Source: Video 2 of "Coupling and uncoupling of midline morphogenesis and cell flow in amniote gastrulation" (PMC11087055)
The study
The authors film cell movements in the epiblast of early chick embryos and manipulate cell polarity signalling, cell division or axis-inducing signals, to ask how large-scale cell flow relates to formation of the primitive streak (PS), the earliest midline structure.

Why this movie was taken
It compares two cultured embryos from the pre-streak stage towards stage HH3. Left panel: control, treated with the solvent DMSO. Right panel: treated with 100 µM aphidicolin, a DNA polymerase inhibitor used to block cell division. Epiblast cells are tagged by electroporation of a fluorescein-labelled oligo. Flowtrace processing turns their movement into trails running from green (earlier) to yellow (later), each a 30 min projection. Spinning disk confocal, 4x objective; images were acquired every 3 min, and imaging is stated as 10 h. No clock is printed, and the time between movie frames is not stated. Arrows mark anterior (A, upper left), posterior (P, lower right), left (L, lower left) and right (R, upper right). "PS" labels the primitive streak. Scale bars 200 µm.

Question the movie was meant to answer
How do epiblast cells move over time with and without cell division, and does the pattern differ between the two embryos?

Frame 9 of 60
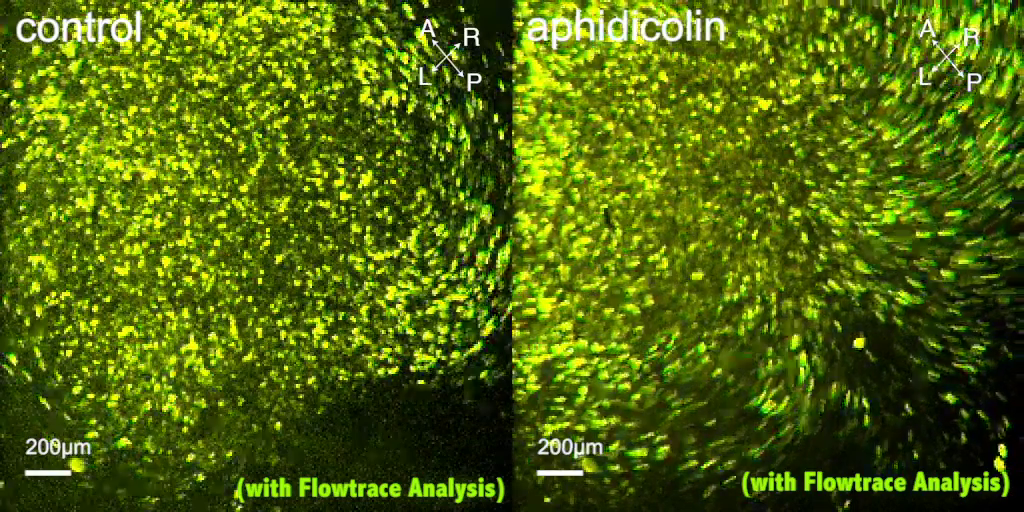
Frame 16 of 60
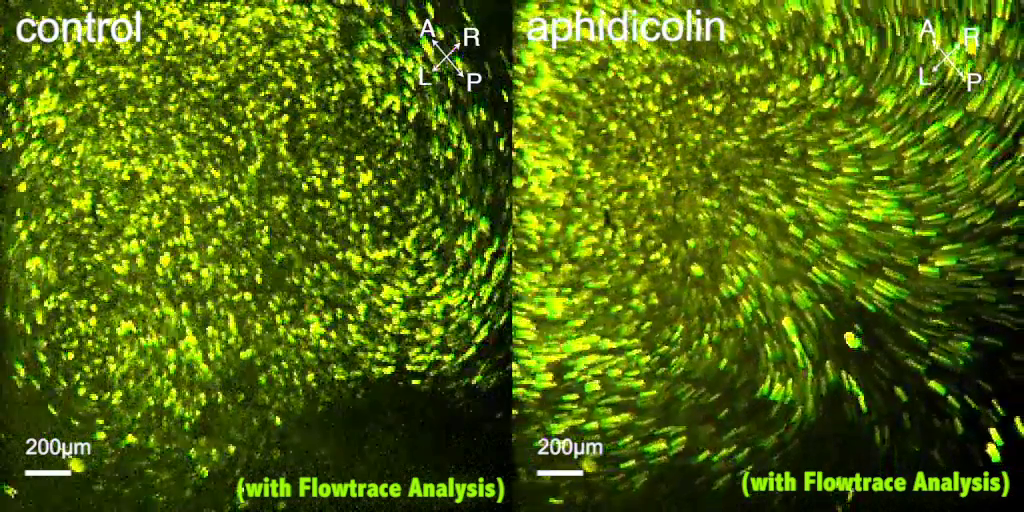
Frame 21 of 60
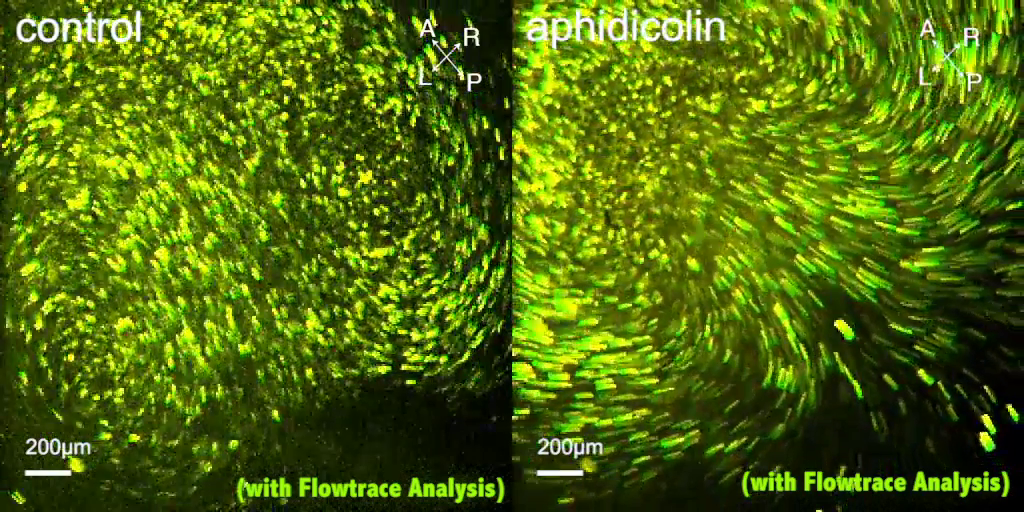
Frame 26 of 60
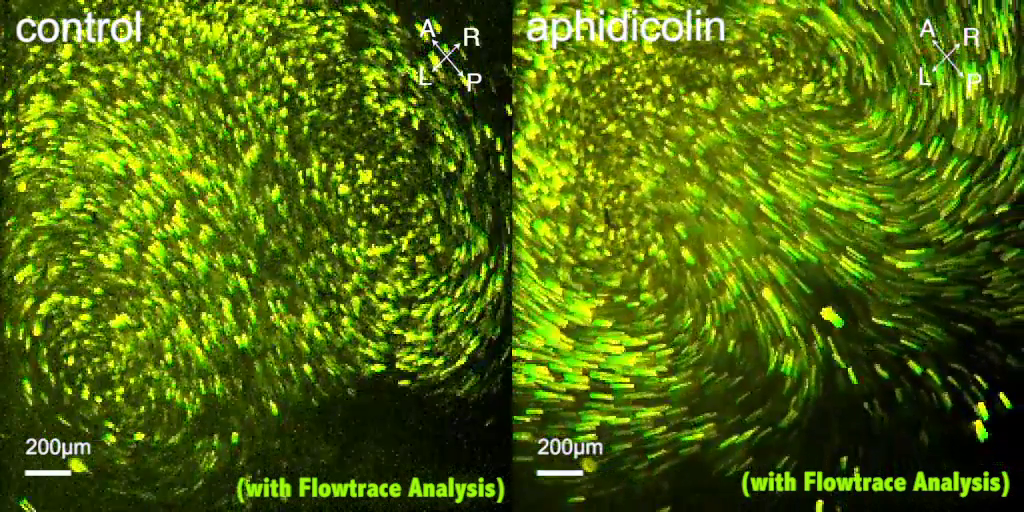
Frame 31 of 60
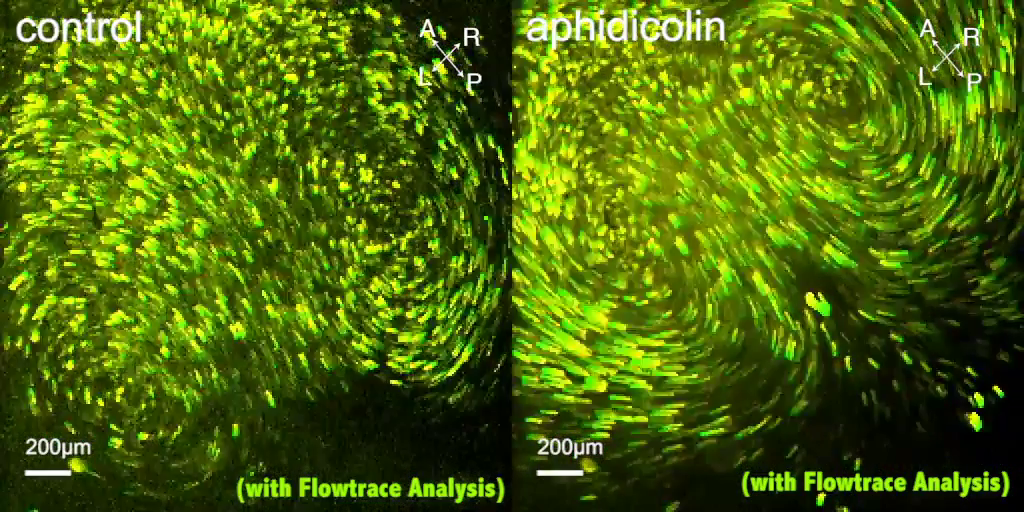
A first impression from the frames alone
Treated sheet converges and shrinks before it rotates. Seen: treated cells run inward from both flanks and from the posterior around slow anterior-central tissue (clear at frames 11-22). Closed loops appear only at about frames 26-36. The notes estimate a central patch loses about 30% of its area by frame 32 and more later, while the control patch does not shrink. Inference: without new daughter cells, contraction may not be balanced by growth, so the flow gains a sink-like component on top of rotation. Alternatives: developmental stage, cell death, stretching or settling in culture. The notes mention similar early convergence in an undrugged embryo.

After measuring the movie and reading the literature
Division-blocked embryo sheets contract about twofold
Early chick embryos often draw their cell sheet inward before it swirls whether or not cell division is blocked, but in the three drug-blocked embryos filmed the central sheet ended at roughly half its starting area, compared with about 80-120% in five embryos without the drug.

An epiblast that turns without net growth or loss keeps its area. In the aphidicolin embryo it does not. The central tissue shrinks to 66% of its area by frame 32 and 52% by the end, while the same patch in the DMSO control reaches 120%. Tracking single spots gives the same contrast, and simulated trail movies show the method does not invent contraction. A converging node fills frames 1-21 and both vortex centres are present by 26-31, although vorticity rises with the convergence from the start. The observation holds.

What cannot be tested here comes first: there are no stage-matched replicates, cell-area maps or ingression counts, so the cause is open.

Convergence itself is not a drug effect. Four of five undrugged embryos also lose central area, one (ectopic Vg1) down to 63% with the node-then-vortex order. The main control is the exception, so the movie exaggerates the difference. The paper already plots the order: Figure 4I and 4J show converging streamlines 'prior to starting the polonaise movements' under aphidicolin, and its text describes initial convergence in undrugged Vg1 embryos.

What differs is depth. Three of three aphidicolin embryos end near half area (0.52, 0.51, 0.50), none of five undrugged do (0.79 to 1.20). Five analysis settings keep the groups apart, narrowly at worst: one aphidicolin embryo ranges 0.46-0.73 with many replaced vectors, undrugged Video 3 embryos 0.76-0.97. Evidence against a stronger claim: re-expansion is clear in only one of five undrugged embryos, contraction levels off in one of three treated ones, radial inflow replaces rotation clearly in one of three, and tracked-dot density does not rise as area falls.

I infer, at 0.45, that contraction is no longer offset by division-driven growth. Stage, drug damage, weak edge spreading and cell loss remain. Death is unlikely as the main cause: TUNEL shows no significant difference, although figure and text give different numbers.

The paper plots trails, streamlines and vorticity; I found no divergence or area in what I read. The nearest paper opened, review PMC7511600, already states that division keeps epiblast area roughly constant, and cites a hydroxyurea block with no effect on growth. The new part is a measured loss to about half in three films. Key division-block papers could not be read. This is a new case of a known kind, and the decisive test is divergence with cell area and ingression in stage-matched embryos.

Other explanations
- Stage or embryo-to-embryo variability (0.25 as main cause). FOR: the main control is the least contracting of 5 undrugged embryos, so the side-by-side view exaggerates the drug effect; start stages and microscopes differ. AGAINST: final central areas do not overlap in 3 versus 5, though at the worst settings 0.73 comes close to 0.76.
- Drug damage or weak edge spreading, leaving inward pull unopposed (0.15). FOR: radial inflow at the end of the aphidicolin control-GFP/COS film; PMC12137940 makes embryo size a contest of epiboly and myosin contraction. Untested here.
- Cell loss by ingression or extrusion (0.08). FOR: tracked dots fall with area (556 to 207). AGAINST: dots may merge in crowded tissue, and undrugged dots fall too (328 to 238). Undecided.
- Cell death (0.04). AGAINST: no significant TUNEL difference, but one late time point, and Figure 2-fig supp 2B prints p=0.12, n=3 with higher values than the text's 10.6 vs 12.1%, p=0.20, n=4.
- Doming out of the focal plane (0.02): halving the area needs about 60 degrees of tilt.
- Measurement artefact (0.01 for the main movie): checks.

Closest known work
Nearest opened: PMC7511600 (review, passages). Same: widespread division keeps the epiblast roughly constant in size despite ingression; p21 mosaic block severely limits growth; aphidicolin disrupts rotation. Differs: gives no contraction time course under aphidicolin, and cites a hydroxyurea plus death-inhibitor block that did not affect growth. Left as new: measured central area loss to about half in 3 of 3 aphidicolin films against 0 of 5 undrugged.

PMC12137940 (passages): embryo size from epiboly against myosin contraction, apical areas decrease; division not manipulated.
PMC10699781 (passages): negative divergence at the streak, positive elsewhere, area homeostasis; no division block in passages seen.
PMC11424473 (passages): contracting and stretching margin, prescribed divergence; no division block in passages seen.
PMC6485541 (Firmino 2016): tried, not in the open collection. Saadaoui 2020 and Cui 2005 were not found or read and may already report area change.

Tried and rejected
- My earlier wording that undrugged sheets 'recover' and blocked ones 'never recover': withdrawn, re-expansion is clear in 1 of 5 undrugged embryos only.
- Convergence specific to aphidicolin: rejected.
- Convergence strictly before any rotation: weakened.
- One-frame PIV on Videos 3-4 was peak-locked; it gave much weaker contraction for Vg1/COS+aph (-0.36 at most, +0.22 at the end) and was discarded.
- Vg1/COS+aph is the weakest measurement: 25-45% of vectors replaced, final 0.46-0.73 by setting. The paper's late streamlines converge where I find about zero divergence.
- Dot density does not rise as area falls, so it does not confirm crowding. Left-panel red in control-GFP/COS+aph stays at 57 to 40 until frame 65 and is 62 at 81, also not clear confirmation; in Vg1/COS+aph it rises 61 to 105.
- Video 1: 10-26% vectors replaced in later frames; whole-field divergence (about -2 %/frame) is stronger than the patch shows.
- First cell tracker gave no output.
- About 6 min per frame is an estimate by eye from trails.

